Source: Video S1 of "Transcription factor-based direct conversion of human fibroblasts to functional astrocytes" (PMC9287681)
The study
The authors use lentiviruses to express the transcription factors Sox9 and Nfib, with or without Nfia, in cultured human fibroblasts, and test whether the cells take on astrocyte markers and functions.

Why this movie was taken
It belongs to a test of calcium signalling after ATP is applied. The cells should be human embryonic fibroblasts infected only with rtTA, the doxycycline-controlled activator, without the conversion factors: the control. They are live at about 5 weeks and loaded with Fluo-4, a dye that brightens when intracellular calcium rises. Single panel; the blue-to-magenta/pink colours are presumably a false-colour intensity scale (no key given). There are 300 frames; frame interval, scale and the moment of ATP addition are not given.

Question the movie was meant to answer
Does Fluo-4 signal in these cells change during the recording, in which cells, and with what time course?

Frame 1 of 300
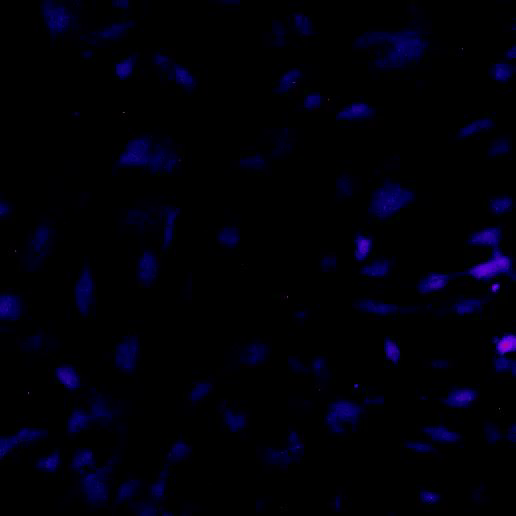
These cells, probably human fibroblasts carrying only rtTA, keep cytosolic calcium low by pumping it out across the plasma membrane and into the endoplasmic reticulum. Extracellular ATP can break that rest. In many cell types, fibroblasts and astrocytes included, it activates P2Y receptors, whose Gq–phospholipase C pathway makes IP3 and opens calcium channels in the reticulum; P2X channels can add entry from outside. Pumps then restore the baseline, so a typical response is a fast rise and slower decay. The experiment asks how much of this signalling fibroblasts show without Sox9 and Nfib; a response here would mean that ATP sensitivity alone does not identify an astrocyte.

At the start, most cells look quiet: Fluo-4 is low on the scale in spindle-shaped and broader, flattened cells alike. A minority are brighter, notably a few neighbours that seem joined by thin processes and, near them, one compact cell with the strongest signal. These could have higher resting calcium or be signalling spontaneously, but Fluo-4 is not ratiometric, so greater dye loading or a thicker, rounded (perhaps stressed) cell body would look the same. One frame cannot separate these; only change within each cell over time can.

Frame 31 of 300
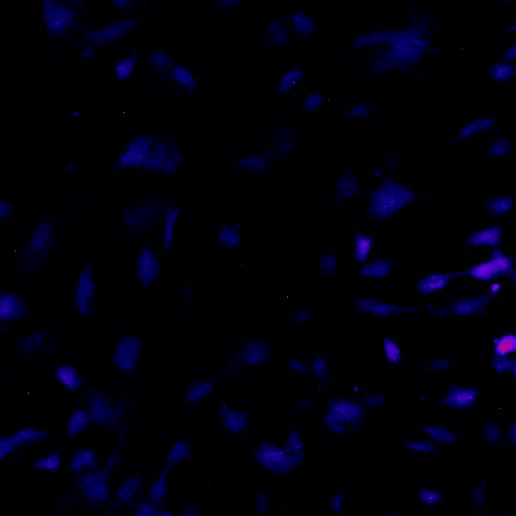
Individual cells are changing calcium on their own schedules while most of the culture stays near rest. One broad cell low in the field, barely visible at first, brightens from about frame 20 and nears a plateau by frame 28, so its cytosolic calcium is probably climbing through store release or entry. A spindle-shaped cell in the upper half does the opposite: its Fluo-4 signal fades over the first 15 frames or so and stays low, as expected if pumps were clearing a rise that began before recording. The strongest compact cell holds steady to frame 28, then starts to climb and is about 30% brighter by frame 31.

Changes this unrelated argue for asynchronous, probably spontaneous activity rather than one shared ATP stimulus, though the time of ATP addition is unknown. Nearly all cells also gain a small, similar amount at frame 31, too little and too uniform to call a response. Apart from that the bright, process-linked neighbours hold steady, which favours dye loading, cell thickness or steadily high calcium over active signalling there.

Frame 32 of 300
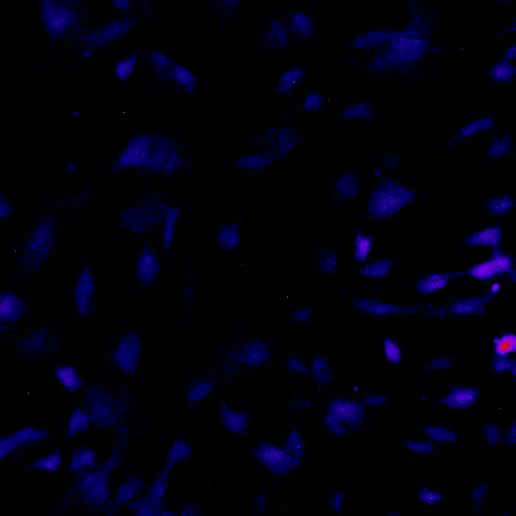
The strongest compact cell is in the middle of a fast calcium rise. Its Fluo-4 signal climbs by another sixth or so in this single step, about five times the gain of other cells, and the climb had already begun around frame 29. A rise this steep in one cell fits store release or entry running well ahead of the pumps.

Every other cell gains a little at the same time. Bright, process-linked neighbours and faint, flattened cells rise by about the same small amount over frames 31 and 32, and the thin edges of flat cells come into view. Calcium release would lift cells by different amounts and after different delays, because receptor number, IP3 production and store filling usually vary. An equal gain everywhere is better explained by extra light added over the whole field. A shared, very weak response cannot be ruled out from one step, but it should then climb or decay within cell bodies. Beyond the strongest cell, the culture still looks near rest.

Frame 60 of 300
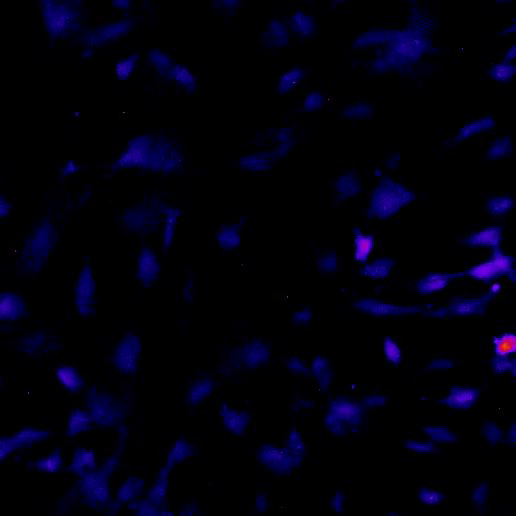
Two compact cells now hold their calcium high after separate, fast rises. The strongest cell finishes climbing by about frame 36, near 1.8 times its early level, and then stays flat to frame 60. A second compact cell, on the inner side of the process-linked neighbours, is flat to about frame 42, rises by nearly half by frame 47 and keeps that level. A quick rise with a sustained plateau would fit store release followed by continued entry, perhaps through store-operated channels, with pumps not yet restoring baseline; the movie cannot identify the source.

A small, faint cell on the opposite side of the field also brightens between about frames 35 and 46, while the broad cell low in the field slowly dims. The cells between stay quiet, so this shows no travelling wave.

Other cells keep the small lift of frames 31 and 32 without climbing or decaying, which fits added light better than a shared ATP transient. Sparse, probably spontaneous signalling explains the rest, although a few unusually ATP-sensitive cells remain possible.

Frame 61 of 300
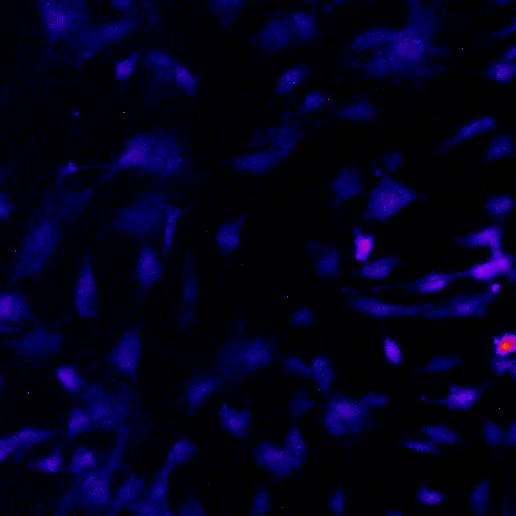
No single cell stands out with a calcium change in this step; instead nearly every cell brightens at once. Cell bodies gain about the same amount whether they are faint or bright, the process-linked neighbours included, and a long, thin cell among the spindle-shaped cells appears from near invisibility. The inner compact cell and the strongest cell add no more than the rest, so supply still balances pumping there.

A calcium response is an unlikely cause. ATP-driven store release usually starts after different delays and by different amounts in each cell, whereas this gain is uniform and complete within one frame. Light added across the field explains it better, as it did for the smaller lift at frames 31 and 32; the empty gaps stay dark because they lie below the bottom of the display scale.

The extra light shows broad, thin margins and tapered processes, as expected of spread fibroblasts holding little dye at low calcium. A shared ATP response is still not evident.

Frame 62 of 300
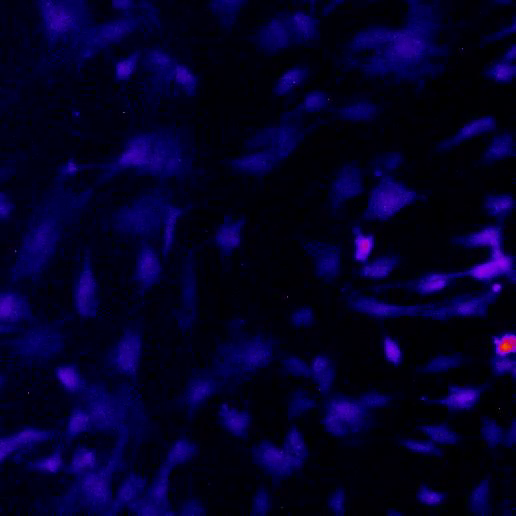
The culture stays near calcium rest, with no cell body rising or falling on its own. The inner compact cell, the strongest cell and the process-linked neighbours keep their places relative to their surroundings, so calcium supply and removal still roughly balance in the two active cells.

All cells again gain a small, similar amount, and the cell-free gaps between the dim spindle-shaped and flattened cells on the opposite side of the field begin to lift too. Calcium-bound Fluo-4 inside cells would not brighten empty gaps, so the added light that appeared at frame 61 is still growing.

One step cannot exclude a slow response just beginning. If ATP were acting through P2Y receptors, some cell bodies should go on climbing past their neighbours over the next frames. So far, this supports only sparse, cell-by-cell activity.

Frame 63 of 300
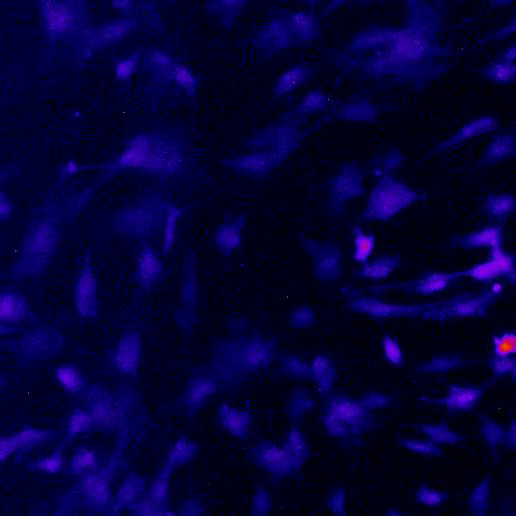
The cells' calcium stays where it was, with no cell body rising or falling apart from the others. The inner compact cell, the strongest cell and the process-linked neighbours keep their lead over their surroundings, so supply and removal remain near balance even in the most active cells.

The lift now reaches the dark, cell-free gaps across most of the field, and cell bodies and gaps gain nearly the same amount. That fails the test set at frame 62: P2Y-driven store release should raise some cell bodies above the rest and leave the gaps dark. A growing background, from stray light, illumination or fluorescence in the medium, explains it best. The thin process of a spindle cell below the strongest cell looks more continuous, but its body gains no more than other cells, so this is probably recovered detail rather than local calcium entry or process growth. A shared ATP response remains unsupported.

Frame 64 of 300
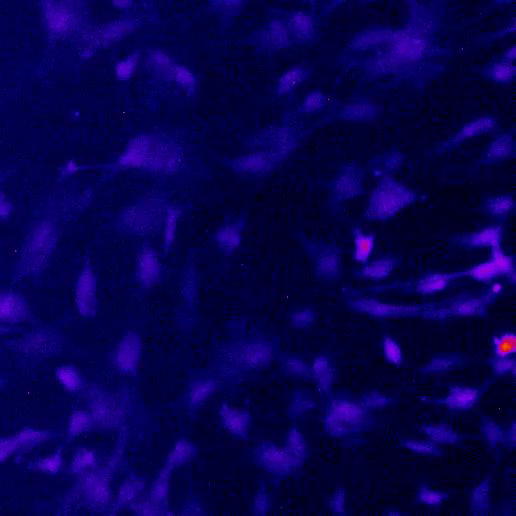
The cells hold their own calcium levels again. The inner compact cell and the strongest cell rise no more than the field around them, and no cell body shows the steep climb expected if P2Y receptors were emptying the endoplasmic reticulum.

What rises is the whole field: cell bodies and the spaces between them gain about equally, most strongly on the side of the dim cells away from the linked neighbours. Fluorescence or light from the medium would do this; calcium inside cells would not. It may mark the arrival of ATP. In the two companion recordings of other cell types a similar field-wide lift comes between about frames 61 and 71, and many cells in one and a minority in the other begin to climb with it or within about ten frames. That makes ATP addition around now likely, though nothing in the frames labels it. If so, responsive cells should soon climb above this raised background, each with its own delay.

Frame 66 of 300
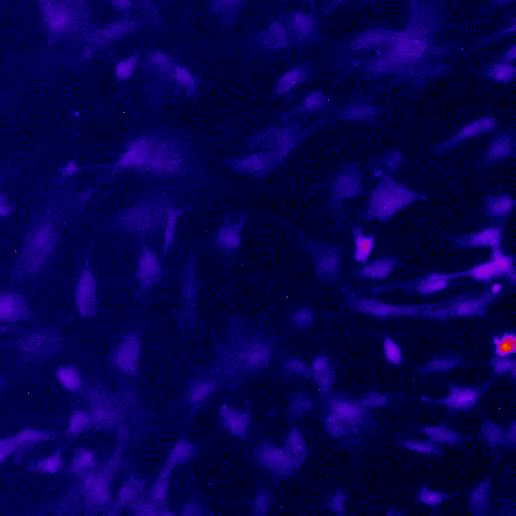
The cells still show no calcium response: the inner compact cell, the strongest cell and the process-linked neighbours keep their lead over their surroundings, and no dim cell body climbs above its neighbours.

The raised background peaks at frame 65 and then eases by frame 66, by about the same amount in cells and in cell-free gaps; most of the lift remains. Pumps clearing cytosolic calcium would lower each cell at its own pace and leave the gaps unchanged, so this fall is not recovery from an ATP response. The broad cell's thin process also looks fainter, but its body barely changes, so lost background explains this better than a local calcium fall or retraction.

An early peak that partly subsides would fit fluid being added and mixing, but that is a guess. If this is the ATP addition, no cell has answered within the first few frames, and a delayed response remains possible.

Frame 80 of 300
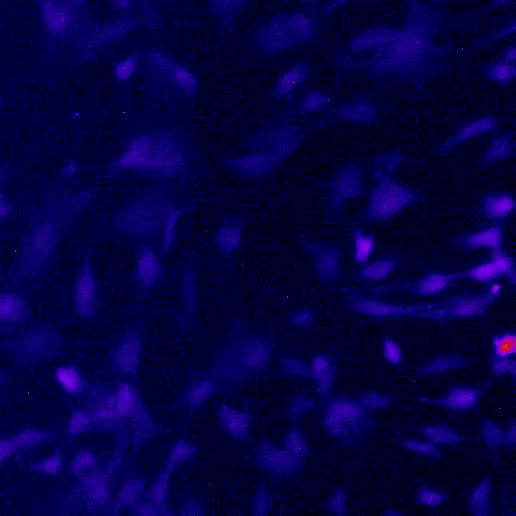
Three cells now raise their cytosolic calcium while the culture around them stays at rest. Two are neighbours among the dim cells, far from the linked group: a compact cell strengthens gradually from about frame 73, and beside it a broad cell that was only a diffuse haze climbs between about frames 74 and 78 and holds at frame 80, its body and spread margins now distinct. The third, a compact cell just above the linked neighbours, begins to climb around frame 77. The surrounding field is getting darker, so stray light cannot explain these rises. Store release through IP3 receptors is likely. The rises begin roughly ten frames after the background lift, so a delayed ATP response in a few cells is possible; gap-junction coupling or released ATP could link the two neighbours, but so could coincidence.

The inner compact cell that rose around frame 46 is losing signal, so pumps may be starting to outpace supply. The strongest cell dims too, but with many others, so falling background contributes. No culture-wide ATP response is visible.

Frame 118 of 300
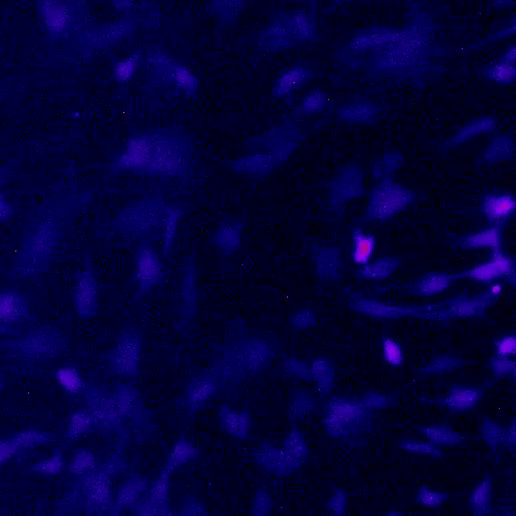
Single cells are now producing complete calcium transients. An oval cell below the linked neighbours is low until frame 91, jumps nearly threefold by frame 94, peaks around 95 and has mostly decayed by 118. This fast rise and slower fall suggests store release followed by pumping, probably by SERCA and plasma-membrane pumps. The compact cell above the linked neighbours climbs to a peak near frame 89, more than double its start, then declines. Just after its climb begins, the narrow bridge running past the ends of two linked neighbours brightens (frames 80 to 86) and fades by about 100, while the bodies it touches do not rise. Calcium or IP3 may have passed from that cell into the bridge, but this is a guess.

The inner compact cell that rose around frame 46 falls back, then fires again between frames 114 and 119, so its stores could probably be released again. The two distant neighbours pass their peaks and decline. The strongest cell loses most of its signal, completing the rise that began near frame 29, so elevated calcium contributed to its brightness. A synchronous ATP response is still absent.

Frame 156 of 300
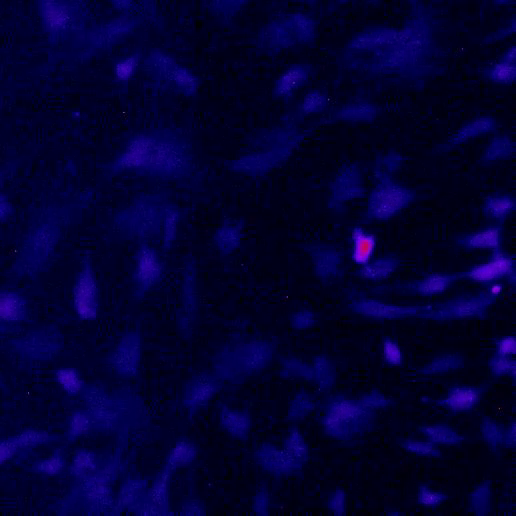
Cells are now showing two kinds of calcium behaviour side by side: sustained elevation and slow recovery. The inner compact cell, which fired its second rise by frame 119, peaks near 124, sags slightly by about 140 and climbs again to its highest level by 156. A plateau with a second push suggests repeated release, or entry that varies, balancing the pumps; stress-related calcium overload could look similar. In human skin fibroblasts stimulated with bradykinin, a sustained plateau needs external calcium [PMC3848849], so entry is plausible here. In the compact cell above the linked neighbours, Fluo-4 instead falls steadily, much more than in those neighbours, so bleaching alone is unlikely and pumps are probably winning. The oval cell below the group and a spindle cell near the lower edge also fade.

Far across the field, a dim tapered cell brightens between frames 131 and 137, peaks near 140 and stays raised. A cell below the oval one makes a small, slow transient around frames 143 to 160. Cells nearby do not follow either, which favours cell-autonomous release over a wave. A shared ATP response remains absent just past the halfway point.

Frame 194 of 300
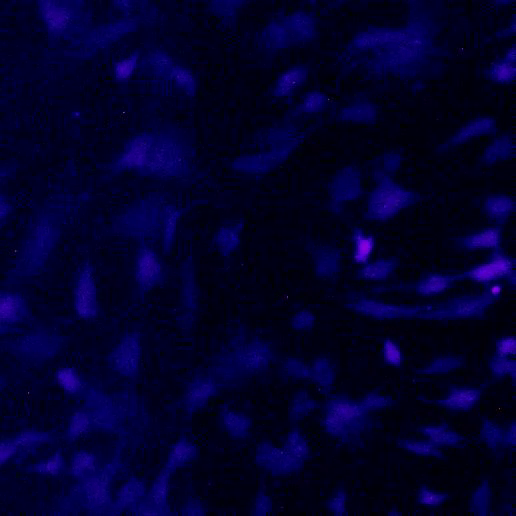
The inner compact cell is now recovering from the long calcium plateau of its second rise. Its brightest core shrinks from about frame 162, fades clearly by 175 and is gone by 194, although the cell still outshines most others. The steep part of its rise took about five frames, whereas more than thirty frames of decline have removed only about two thirds of it. That asymmetry suggests rapid release, then sustained supply that weakened until SERCA and plasma-membrane pumps gained the upper hand.

The linked neighbours hold nearly level, so bleaching or illumination alone cannot explain the drop. Recovery with the cell's shape intact makes the irreversible overload considered at frame 156 less likely, though dye leaking from a damaged cell could also lower Fluo-4.

The compact cell above the linked neighbours fades the last of the way to its resting level. No other cell starts a clear transient, so the culture is moving toward rest, with no shared ATP response by frame 194.

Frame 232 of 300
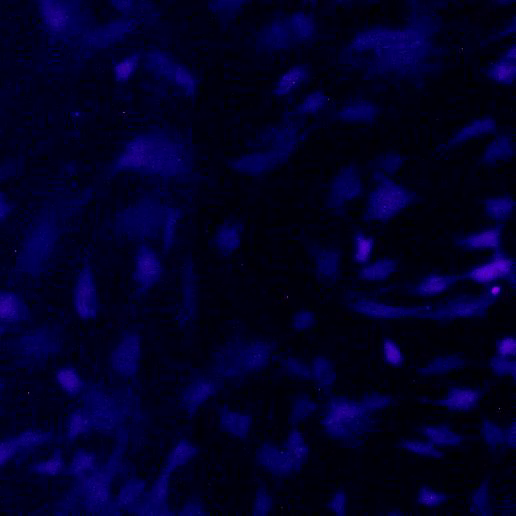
The bridge between two linked neighbours produces a second calcium transient. Between frames 195 and 200 Fluo-4 rises by nearly three quarters along this narrow strip, then falls through frame 213 and is close to its starting level by about 220. Fast onset and slower recovery fit store release or brief entry followed by pumping.

The two cell bodies it touches change only slightly, and mainly at the ends nearest the strip. The bridge therefore behaves like a unit of its own, perhaps a thin cell lying across its neighbours' ends rather than a process of either. Its first transient, around frames 80 to 86, came while the compact cell above it was rising; this time that cell stays at rest, so the bridge does not need a signal from it. Gap junctions might still pass a little calcium or IP3 into the neighbours, but scattered light from the bright strip could give the same small gain.

The inner compact cell keeps fading toward baseline. No cell beyond the linked pair follows, so the event stays local and a culture-wide ATP response remains absent.

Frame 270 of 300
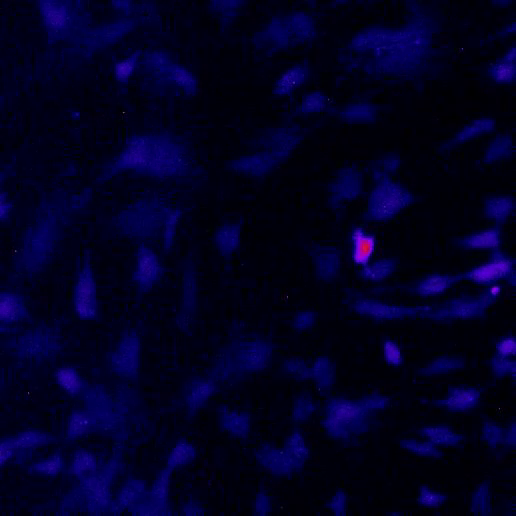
The inner compact cell fires a third calcium rise after a long recovery. Its Fluo-4 is still low at frame 248, triples by 254, and by 270 has lost about a fifth of the gain. As with its rise before frame 118, the steep climb takes about five frames and removal is much slower. This fits rapid release from a refilled endoplasmic reticulum, probably through IP3 receptors, with continued entry or release partly offsetting the pumps.

A rise this strong, the largest of the three, shows that the cell kept its dye, so leakage, left open at frame 194, was probably not the main cause of the earlier fall. Stress in a damaged cell still cannot be excluded.

Across the field, the tapered cell that rose near frame 135 brightens modestly again around frames 236 to 250, and a cell at the field's far edge rises a little between about 248 and 255. The oval cell below, the flattened cell beside the compact one and the linked neighbours stay level, so neither a spreading wave nor a shared ATP response is visible. Three widely spaced rises in one cell, the first before the background lift, favour intrinsic, repeating activity.

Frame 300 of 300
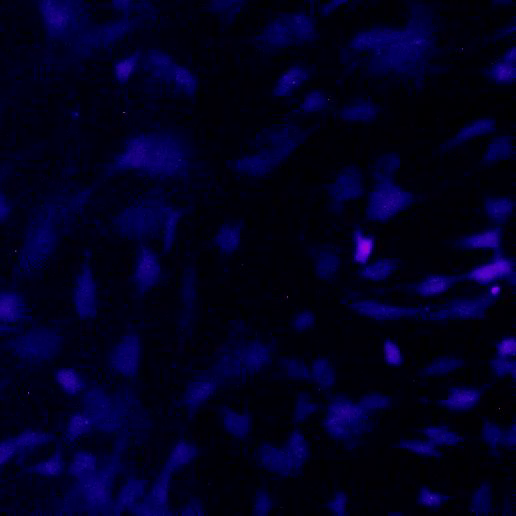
The inner compact cell is now recovering from its third calcium rise. Fluo-4 falls steadily from its peak near frame 254, has lost about two thirds of the gain by the end, and still stands above that of most cells. The second rise was held for some 40 frames before it fell; this one declined almost from its peak, so sustained supply was probably weaker, letting SERCA and plasma-membrane pumps lower calcium sooner; a partly refilled store could explain this, but that is a guess. The linked neighbours barely change, so bleaching alone does not explain the fall. The tapered cell across the field loses its modest second rise while the cell beside it holds nearly steady.

Over the recording roughly a dozen of about a hundred cells change calcium, with rises usually faster than recoveries and mostly unrelated timing. If the background lift around frames 61 to 65 marks ATP, as the companion recordings suggest, only a handful of cells rose in the following 40 frames, about as many as before it. The movie shows no culture-wide response, as expected of a weakly ATP-responsive control, and individual ATP-triggered rises still cannot be separated from spontaneous ones.

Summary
These cells, presumably control fibroblasts, keep cytosolic calcium low by pumping it out or into the endoplasmic reticulum. Release or entry raises it, and pumps restore it. Most stayed near rest while roughly a dozen of about a hundred signalled, mostly on separate schedules. A broad cell rose around frames 20–28. The strongest cell rose at 29–36, held to about 66, then fell to or below its starting level by 118–156. A compact cell on the inner side of the linked group rose three times: at 42–47, at 114–119 with a plateau to about 160, and at 249–254 with partial recovery by 300. A distant pair rose from about 73, a compact cell above the linked group at 77–89, and an oval cell at 92–94, mostly recovered by 118. The bridge beside the linked neighbours flashed at 80–86 and again at 195–200. Where timing could be followed, rises were usually faster than recoveries, fitting release or entry followed by pumping, though the calcium source was not tested. Two field-wide lifts, at 31–32 and 61–65, raised bright and dim cells by similar amounts, and the second raised gaps too, so they are not cellular responses.

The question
The movie answers mostly. Fluo-4 changes in a minority of cells; steep rises take about five frames and recoveries tens, while real times are unknown. No strong synchronous response appears. The lift at 61–65 probably marks ATP addition, because both companion recordings show a similar lift at about that point, followed at once or within about ten frames by cell rises. In the 40 frames after it, 5 of 98 cells rose here, against 76 of 81 and 18 of 115 in the companions by the same test. Since 4 of the 98 had risen before it, the few later rises may be ATP-triggered or spontaneous. Cultured human skin fibroblasts can raise calcium when given 1 mM ATP [PMC3848849], so weak responsiveness here may depend on cell source or dose. A weak shared rise hidden in the lift cannot be fully excluded.

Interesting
1. The inner compact cell rose three times, once before the probable ATP addition, and stayed high for about 40 frames in the second. This could mean intrinsic activity sustained by calcium entry, or stress. The repetition is certain, the mechanism is not. Recording without ATP, removing external calcium, blocking store-operated entry and adding a viability dye would separate these.

2. The bridge flashed twice, first while the compact cell above it was rising and later while that cell was quiet; the bodies it touches barely changed. It may be a separate thin cell, sometimes receiving calcium or IP3 through gap junctions. The flashes are certain, coupling is a guess. Membrane labelling, faster imaging, photobleaching recovery of a diffusible dye and gap-junction blockers would test it.

3. The strongest cell rose fast, held for about 30 frames and fell slowly from about frame 66, ending somewhat below its start. Calcium recovery fits best, since the rise was seen; dye loss may explain the lower end level. Ratiometric Fura-2 with a death marker would distinguish these.

